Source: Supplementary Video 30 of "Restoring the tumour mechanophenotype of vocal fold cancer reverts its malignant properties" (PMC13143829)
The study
The authors compare patient-derived vocal fold cancer cell lines from an early (T1, UT-SCC-11) and an advanced (T3, UT-SCC-103) tumour with non-cancerous HaCaT keratinocytes, and study adhesion, collective movement and responses to mechanical stimuli.

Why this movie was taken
It belongs to a set in which monolayers of the three lines receive control IgG or antibodies blocking integrins (cell-surface receptors for the extracellular matrix), and movement is measured by particle image velocimetry. Here T3 cells are on plastic coated with collagen and fibronectin, in growth medium with the α3 integrin-blocking antibody P1B5 (10 µg/ml). Single greyscale panel, label-free transmitted light, no fluorescent marker. Incucyte S3, ×20, one image every 10 min for a stated 24 h; the printed clock runs from 0 h to 22 h 40 min in the frames supplied. No scale bar; each image is repeated about ten times in the file. The exact time of antibody addition relative to the first frame is not stated.

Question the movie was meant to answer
How do T3 cells in a monolayer move over about a day when α3 integrin is blocked, in speed and in coordination between neighbours?

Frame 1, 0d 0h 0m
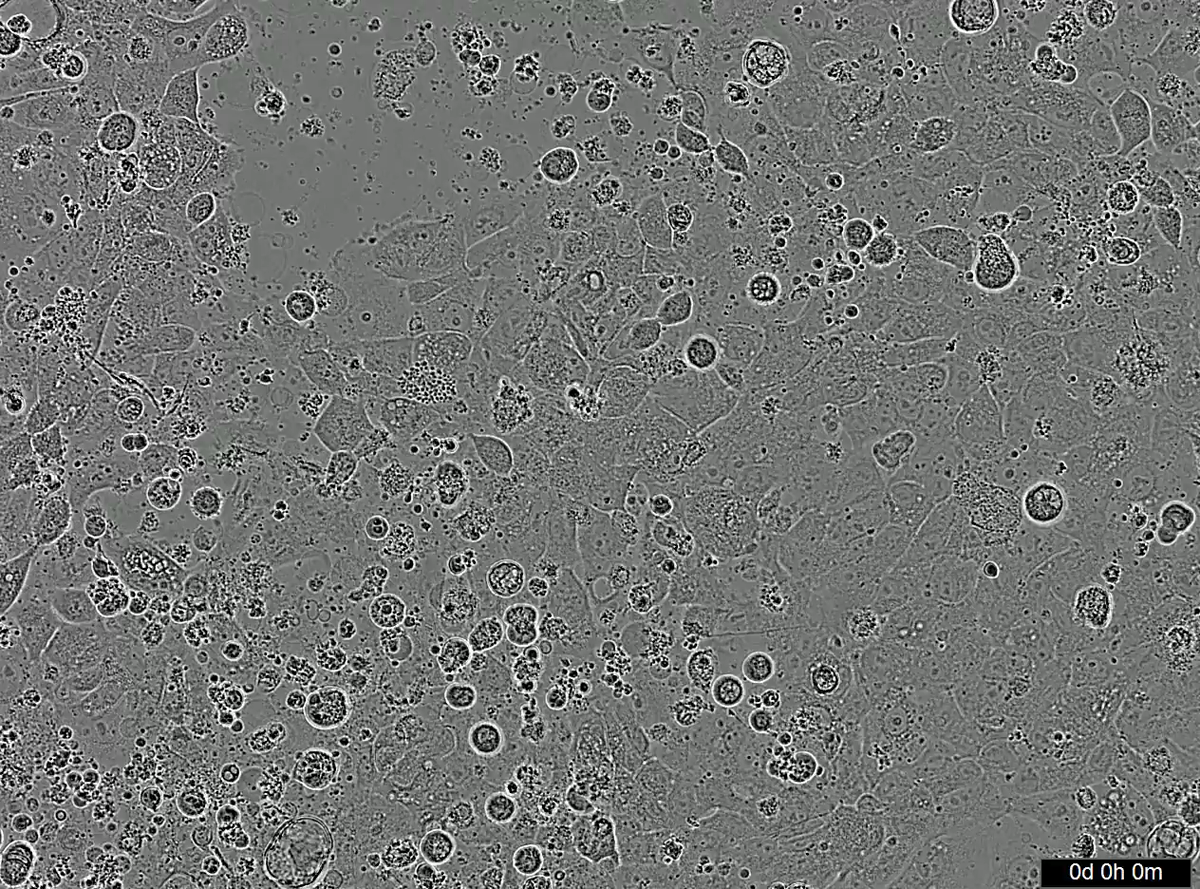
The T3 vocal fold carcinoma cells form an epithelial sheet, a system in which each cell pulls on the matrix below through integrins and on its neighbours through cell-cell junctions. In such sheets, lamellipodia and actomyosin contraction drive crawling, while junctions transmit force and align neighbours' movement. From other work, α3 integrin pairs with β1 and chiefly binds laminin-332, which keratinocytes and squamous carcinoma cells often deposit themselves. P1B5 should therefore mainly weaken grip on cell-made laminin, and perhaps only partly: keratinocytes also hold such deposits through α6β4 integrin (PMC3341393). Other integrins still hold the supplied collagen and fibronectin. The experiment asks whether losing the α3 contact changes the cells' speed or coordination.

At the start, the cells have spread and joined into a nearly continuous layer, very flat to the right, with faint borders and visible nuclei, but an uncovered area remains in the upper left, bordered by broad, thin cell margins that could advance into it. Smaller, sharply outlined polygonal cells sit among the flat ones. Many round, refractile cells and granular clusters lie on or among the sheet, densest at lower left; most are probably dying cells and their fragments, though some smooth round ones could be mitotic. Since antibody timing is unknown, this death cannot be attributed to α3 blockade, and one frame says nothing about motion.

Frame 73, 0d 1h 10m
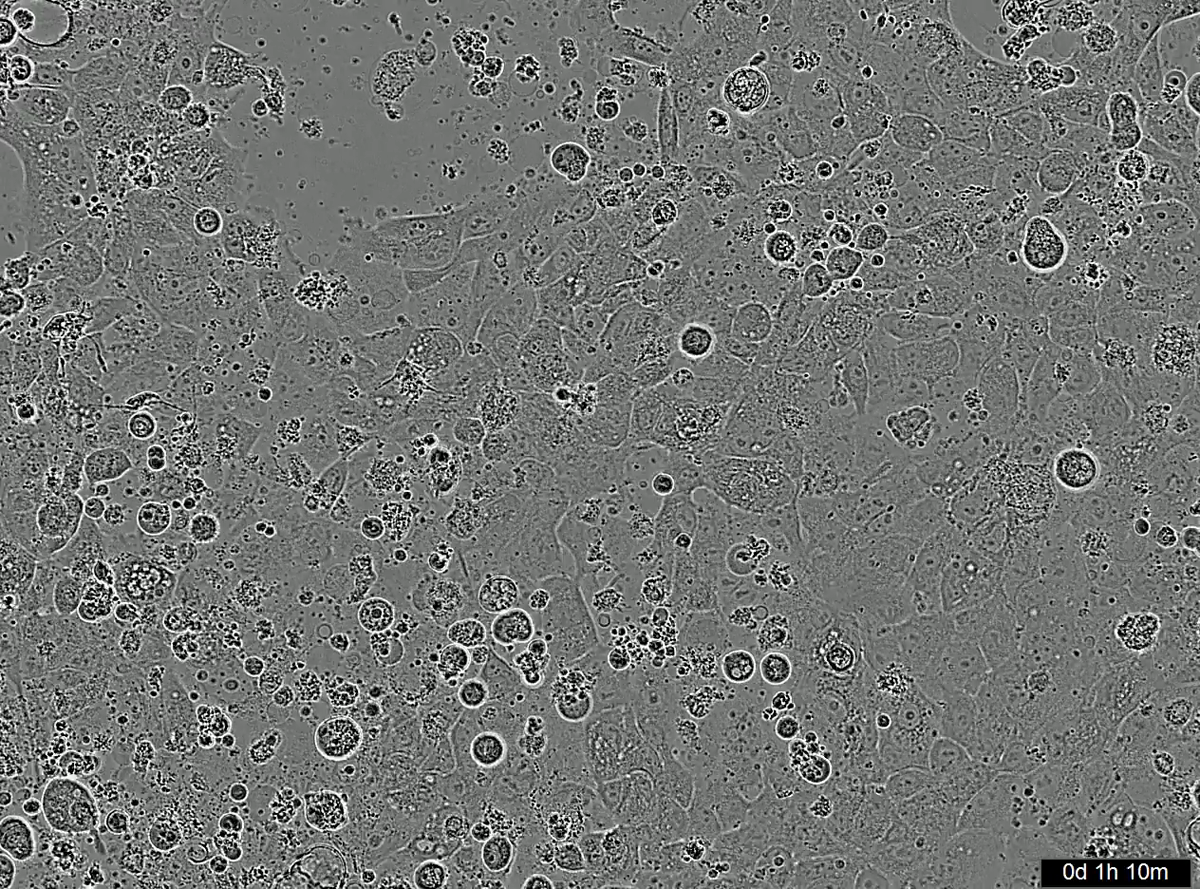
The T3 cells are already advancing into the free space despite the antibody: thin margins spread in from the left and from below, and the original bare area loses about a quarter of its surface. Debris on the bare plastic stays put, so this is not stage drift. The lower margin partly draws into a pointed edge as it goes, as if spreading and contraction alternate along it.

Within the sheet, movement is uneven rather than a shared flow. On the right, cells carry large rounded ones sideways and upward by more than a cell radius, while many rounded cells on the lower left barely shift. With α3 presumably blocked, other integrins binding collagen and fibronectin probably supply the traction, though without the IgG control its effect cannot be judged.

The small polygonal cells now look less like a separate type than a passing contracted state: several round up, stretch or flatten within 10–30 minutes, as expected if actomyosin contraction alternates with respreading. New smooth-edged gaps appear at the upper left and upper right borders, suggesting that cells pull apart or retract under tension, although movement from outside the field may contribute.

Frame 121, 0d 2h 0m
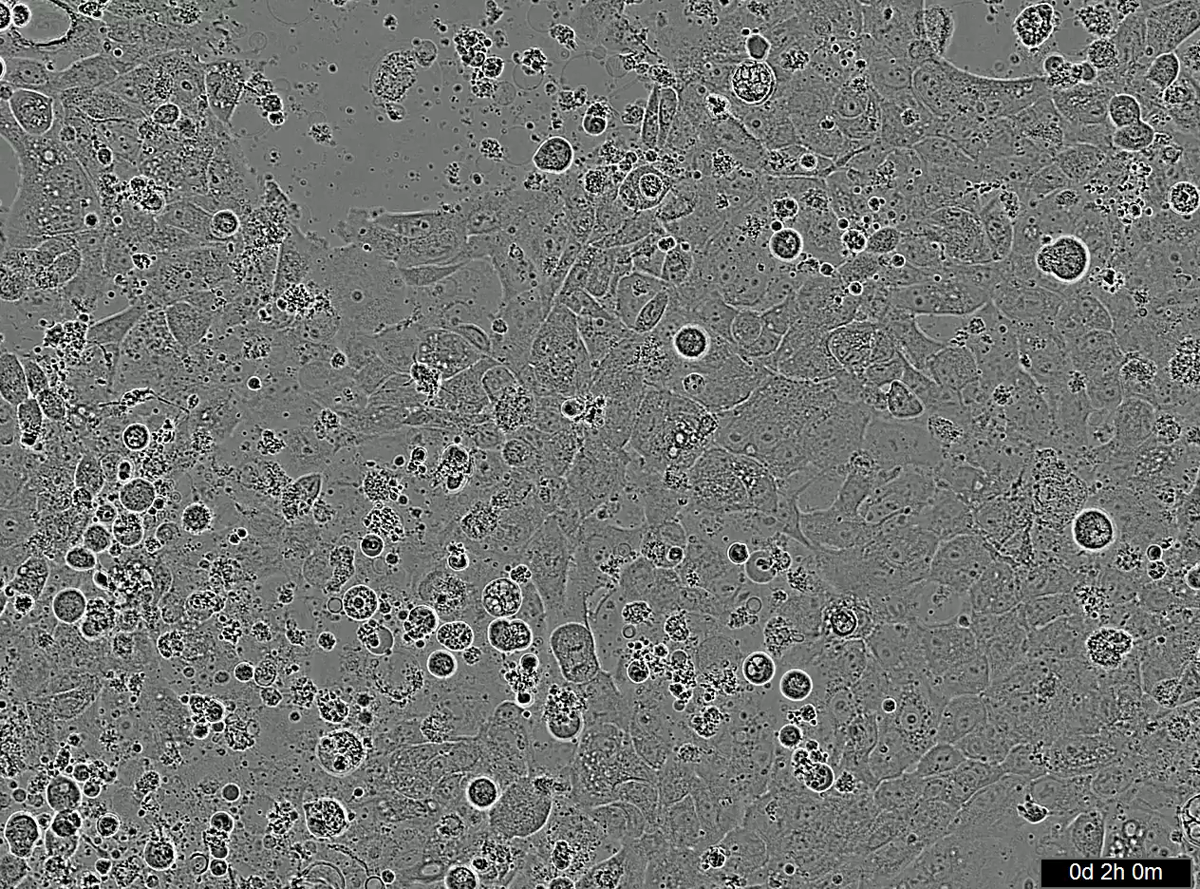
The T3 cells are dividing while α3 is presumably blocked. Beside the lower-left region, one flat cell rounds within 10–20 minutes, shows a bar across its middle at 1h 40–1h 50 min, probably the metaphase chromosome plate, and by 2 h has elongated around two separated plates, as expected in anaphase. At the left edge several cells become compact; one passes through a pear shape with a tail, turns oval, and gives way between 1h 50 and 2 h to two small touching bodies, probably daughters. At least some of this fast rounding is therefore mitotic, when cells normally loosen matrix grip and stiffen their cortex; another cell rounds just below without visible division, so contraction remains possible there.

On the right, one large rounded cell is carried downward by more than its diameter, while a nearby granular one shifts upward, so coordination extends only over short distances. Small concave gaps open inside the right-hand sheet, and the upper-right gap enlarges under a taut, arched rim, which supports tension between cells exceeding local adhesion. The original bare area keeps narrowing from its left and lower margins, to about three fifths of its starting size, so spreading and retraction go on side by side.

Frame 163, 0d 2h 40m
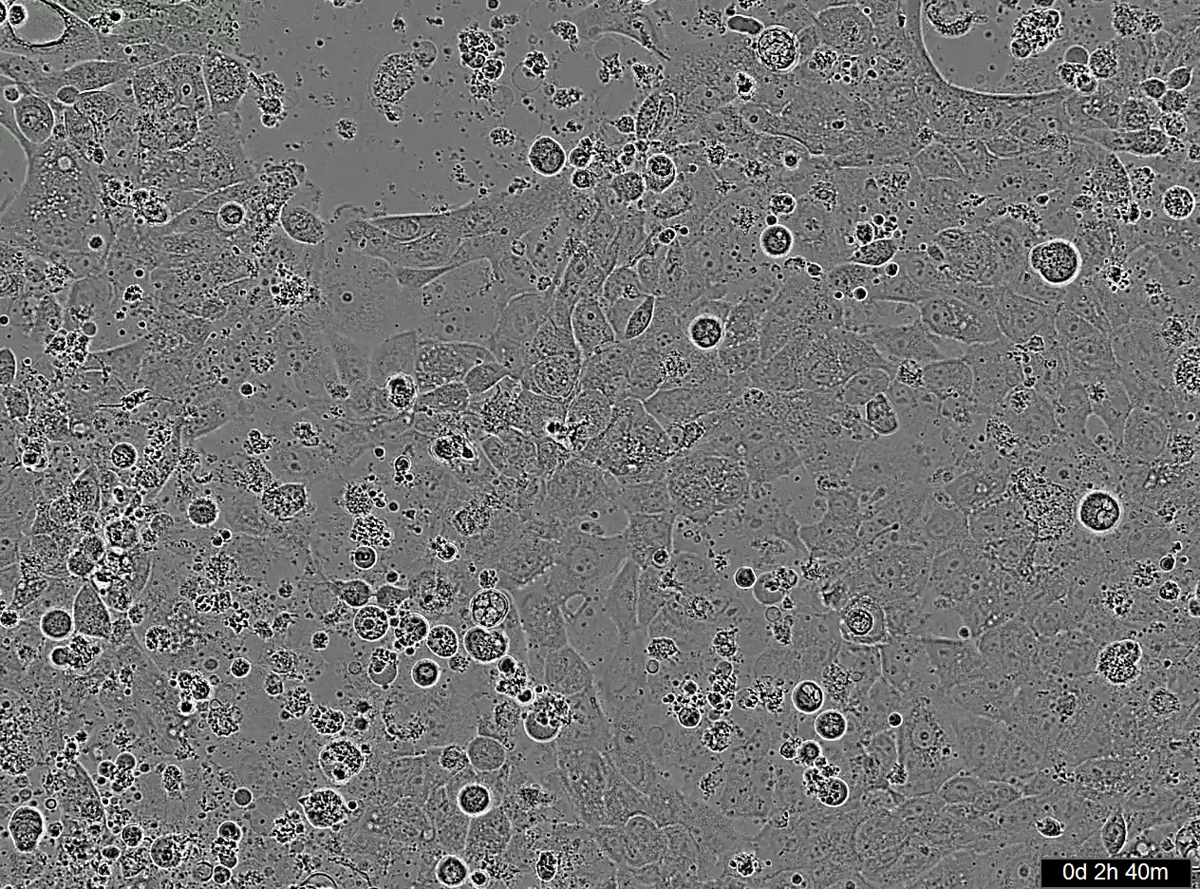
The dividing T3 cell beside the lower-left region finishes quickly and regains its grip: two daughters lie side by side by 2h 10 min and are flat by 2h 20 min, so matrix adhesion recovers within minutes of anaphase despite presumed α3 blockade. A second division follows among the lower-left debris. There a granular flat cell contracts into a tailed oval by 2h 20 min, carries a faint bar across it at 2h 30 min, and is two tapered daughters joined by a narrow waist at 2h 40 min; it never became a sphere, so cells here can divide while still partly attached. Contraction without division also occurs: two cells higher up become compact and flatten again within 10 minutes.

Two rounded cells on the sheet travel together down and to the right by more than a diameter, mostly after 2h 20 min, while a large one to their right is carried upward. Movement is therefore shared locally but not across the sheet. The upper-right gap widens and a small concave gap opens near the centre, consistent with tension pulling cells apart. Substantial adhesion and traction remain, probably through integrins other than α3.

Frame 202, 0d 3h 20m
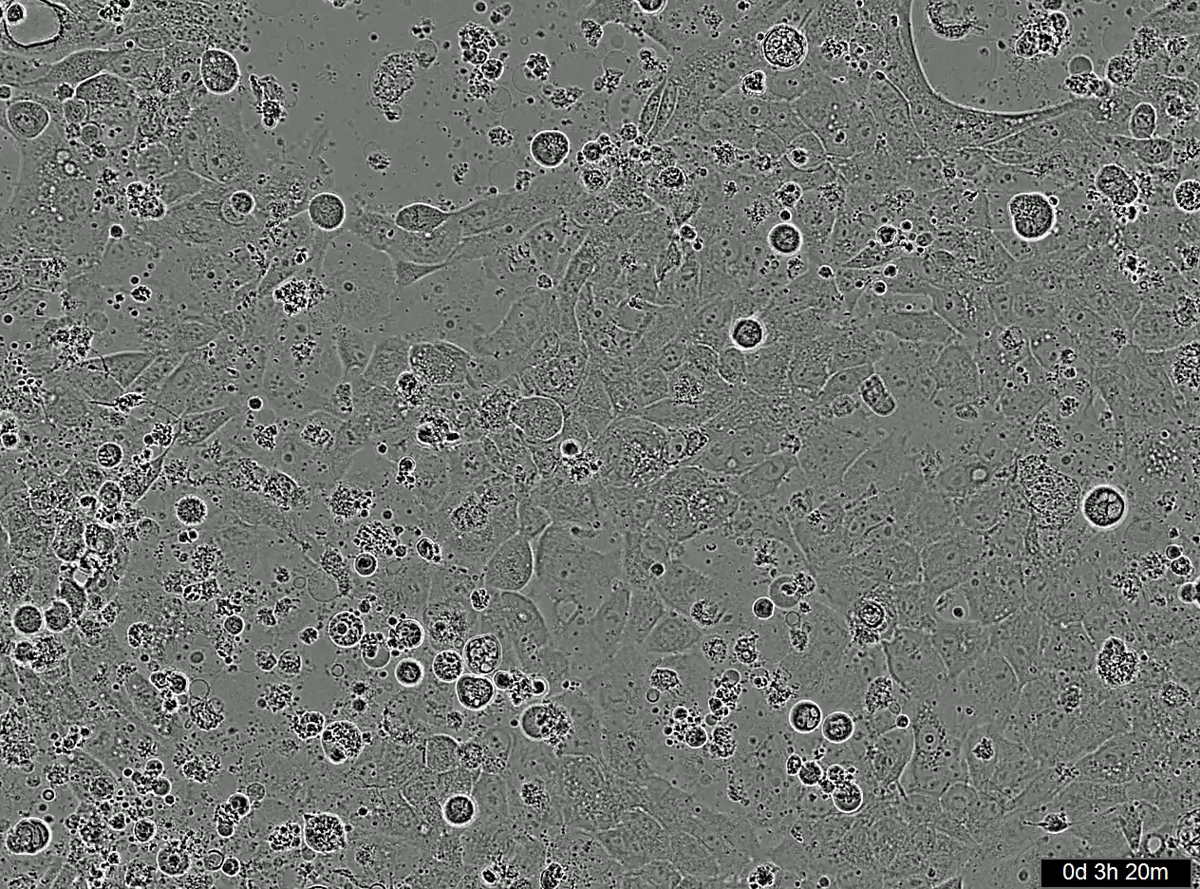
The T3 cells keep alternating between contraction and spreading, with compaction now appearing in several cells along the border of the bare area. One margin cell draws into a spindle by 3 h, a neighbour to its left passes through a short tapered shape before becoming round by 3h 20 min, and a cell higher up goes from flat to oval to round. Such smooth rounding over 20–30 minutes fits either partial release from the matrix or entry into mitosis; none of these has divided yet. Meanwhile the two tapered daughters at lower left flatten within 20–40 minutes, and compact cells in the central sheet spread, so grip is rebuilt after division too.

Transport stays local: one rounded cell moves rightward by about its diameter, a large one travels upward mostly after 3 h, and another below it barely shifts. The upper-right gap enlarges, its rim now a thicker band, probably cells drawn together under tension. The bare area narrows only slightly in this interval, just as its border cells contract; a plausible reason is that rounding cells stop spreading forward.

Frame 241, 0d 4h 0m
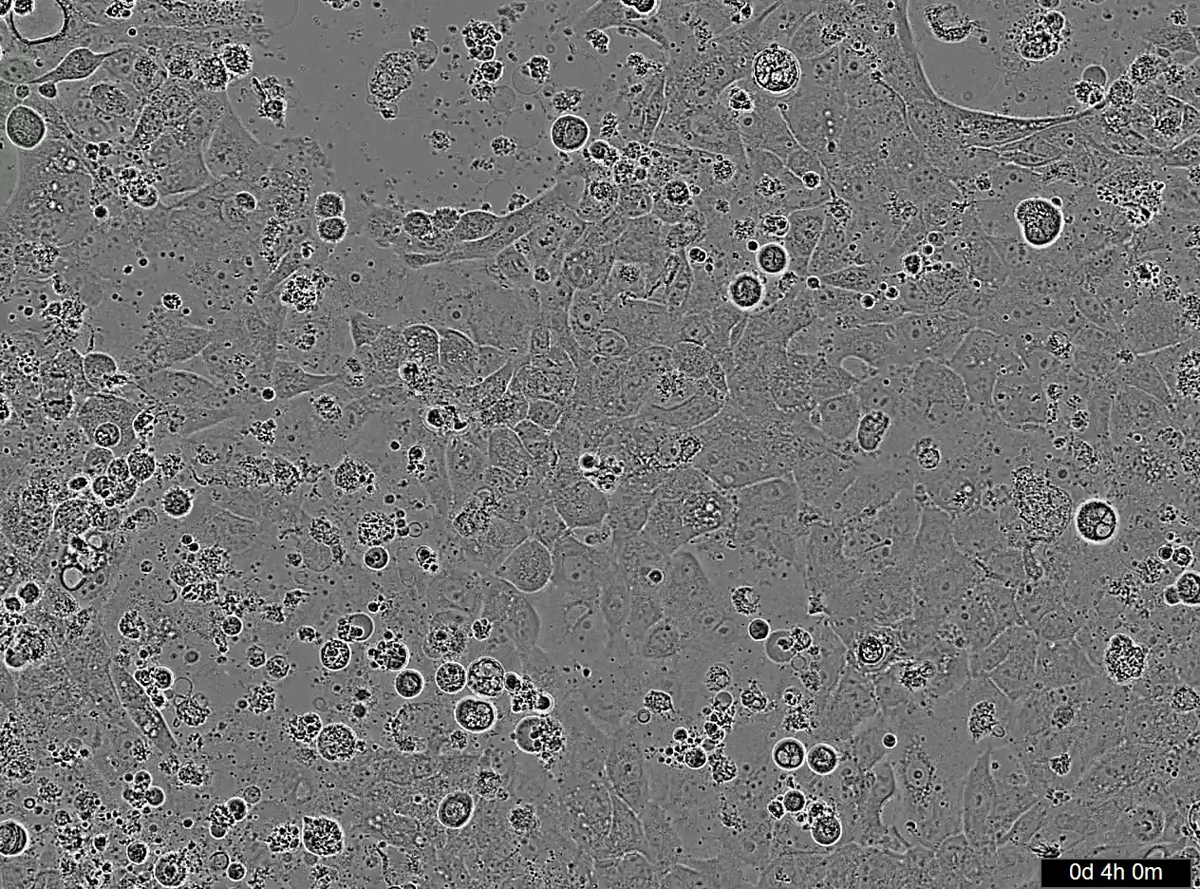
The T3 cells keep dividing while α3 is presumably blocked. On the border of the bare area, the smooth cell that had rounded by 3h 20 min is replaced between 3h 30 and 3h 40 min by two smaller, touching round cells, which remain paired at 4 h. The former spindle to its right rounds by 3h 30 min and splits in the same way by 3h 40 min. This resolves the rounding of both border cells as mitotic rather than as loss of anchorage.

Movement remains locally shared. Four rounded cells at lower right travel together down and left by about a diameter, probably carried by the sheet beneath, while two in the upper centre converge, one moving up and the other down and left. A stretched, vacuolated cell emerges in the lower-left region, so spreading continues there despite dense debris. The bare area hardly changes while its border cells are rounded and dividing, and the upper-right gap grows further, so for now retraction is at least keeping pace with spreading.

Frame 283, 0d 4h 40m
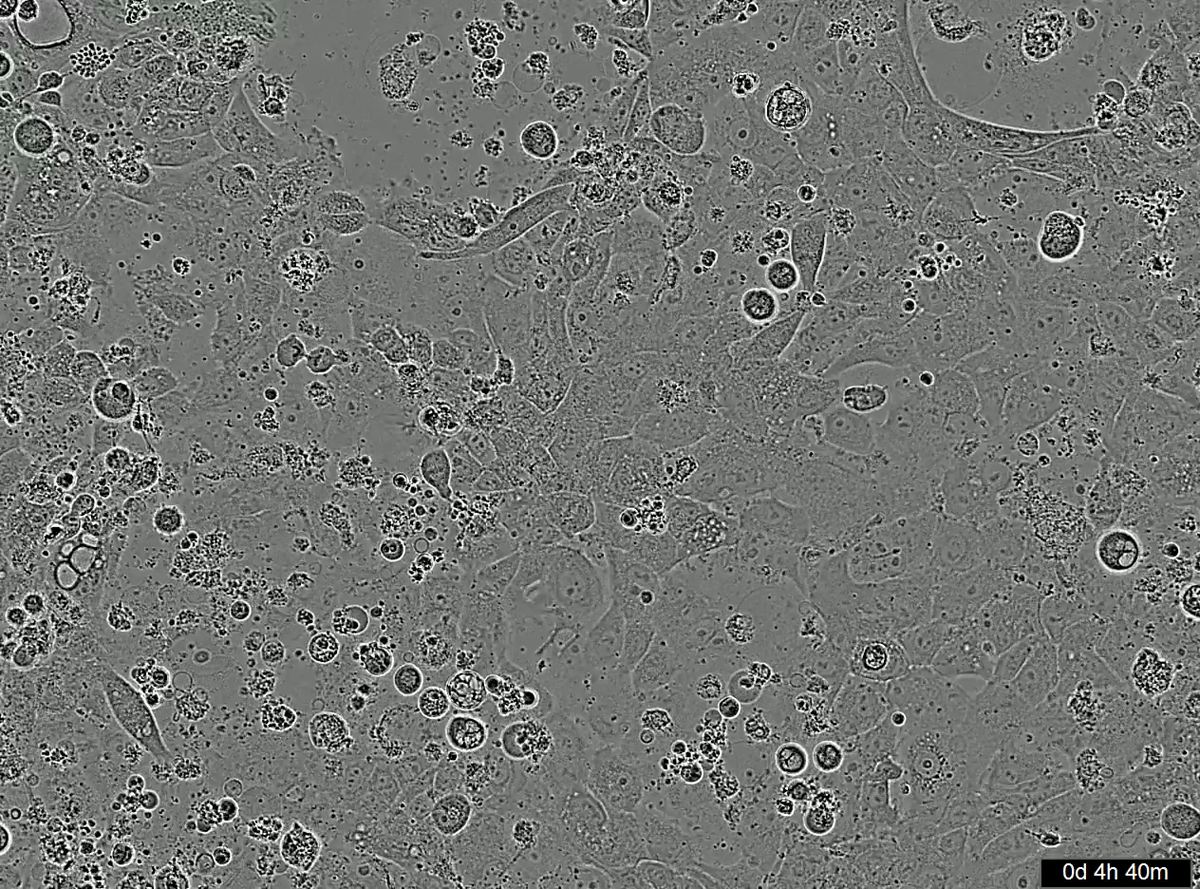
The T3 cells rebuild their matrix grip after division despite the antibody: the two round daughters on the border of the bare area flatten together, mostly within the first 10–20 minutes, and stay side by side. The row of compact cells to their right also flattens, and a long spindle cell now lies along that margin. With its border spreading again, the bare area resumes shrinking, to just under half its original size. Integrins binding collagen and fibronectin probably support this, though incomplete α3 block is also possible.

Another division goes through only partial rounding. Below the border, a flat cell with a tail becomes a teardrop by 4h 10–4h 20 min and is two touching round bodies at 4h 40 min. Nearby, a large cell rounds around a smaller body enclosed within it, probably a cell-in-cell pair.

On the right, a small gap widens under an arched rim by 4h 30 min, then a granular oval cell shifts up and rotates to lie within it. Rounded cells around it drift down and right, while the lower-right group that moved together earlier now barely shifts, so local coordination is also short-lived. At lower left, one cell's vacuoles swell, suggesting stress of unknown cause.

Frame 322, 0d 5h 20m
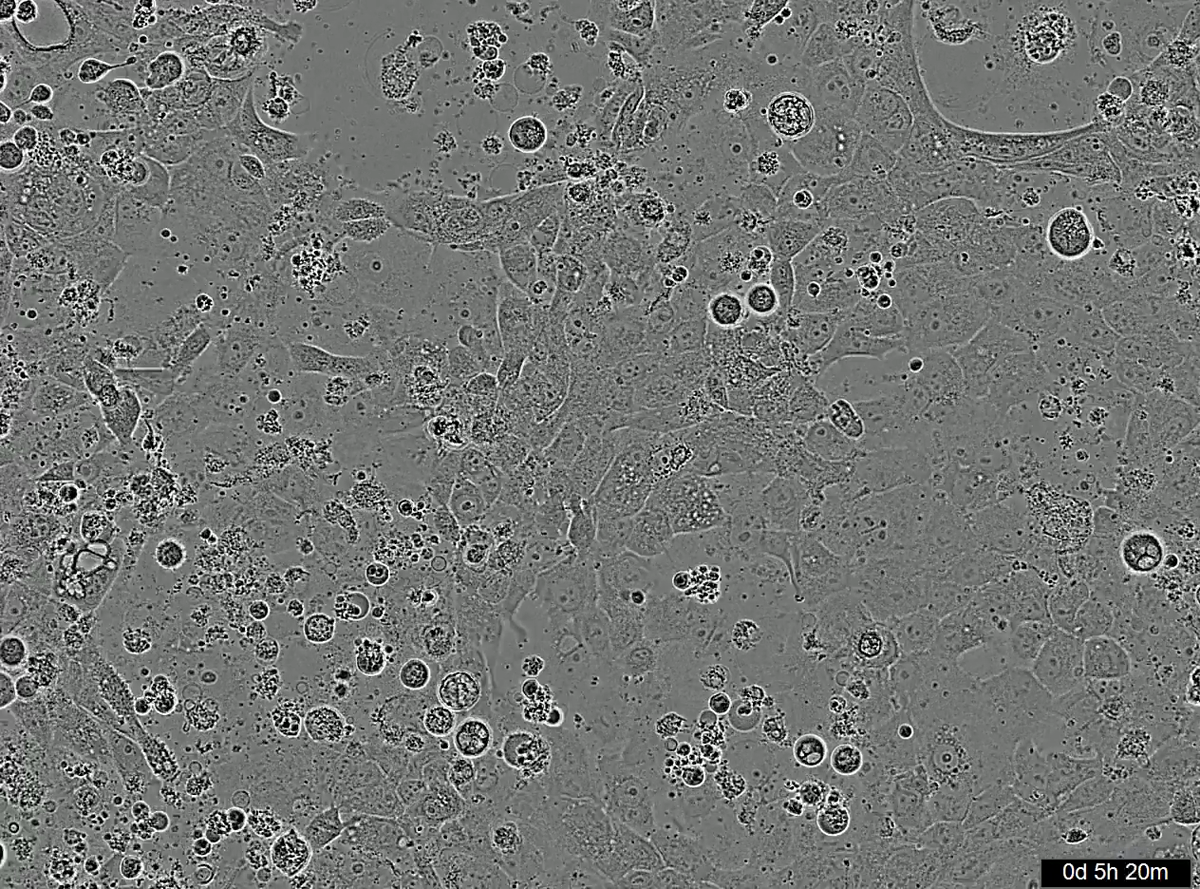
The T3 cells continue to round, divide and respread under presumed α3 blockade. The large round cell that encloses a smaller body is replaced between 4h 50 and 5 h by a cluster of two or three small cells with the dark inner body between them, and these stretch into tapered cells by 5h 10–5h 20 min. The host has therefore probably divided with its cargo inside. In other tissues such enclosed cells lengthen mitosis and disturb cytokinesis (PMC9816111); here the count of daughters is uncertain. At lower left, the long spindle cell is replaced over the same 10 minutes by two compact cells in tandem, which elongate again by 5h 20 min, probably division of an incompletely rounded cell, although a neighbour emerging from beneath is possible. The earlier teardrop's daughters have also spread.

The vacuolated cell's vacuoles shrink abruptly after 5h 10 min, probably by fusion or emptying, so their swelling was not simply progressive.

Movement stays poorly coordinated: two rounded cells in the upper centre drift left and down while those further right drift rightward, and a central granular cluster descends as an adjacent vacuolated cell rises. The bare area narrows only a little further.

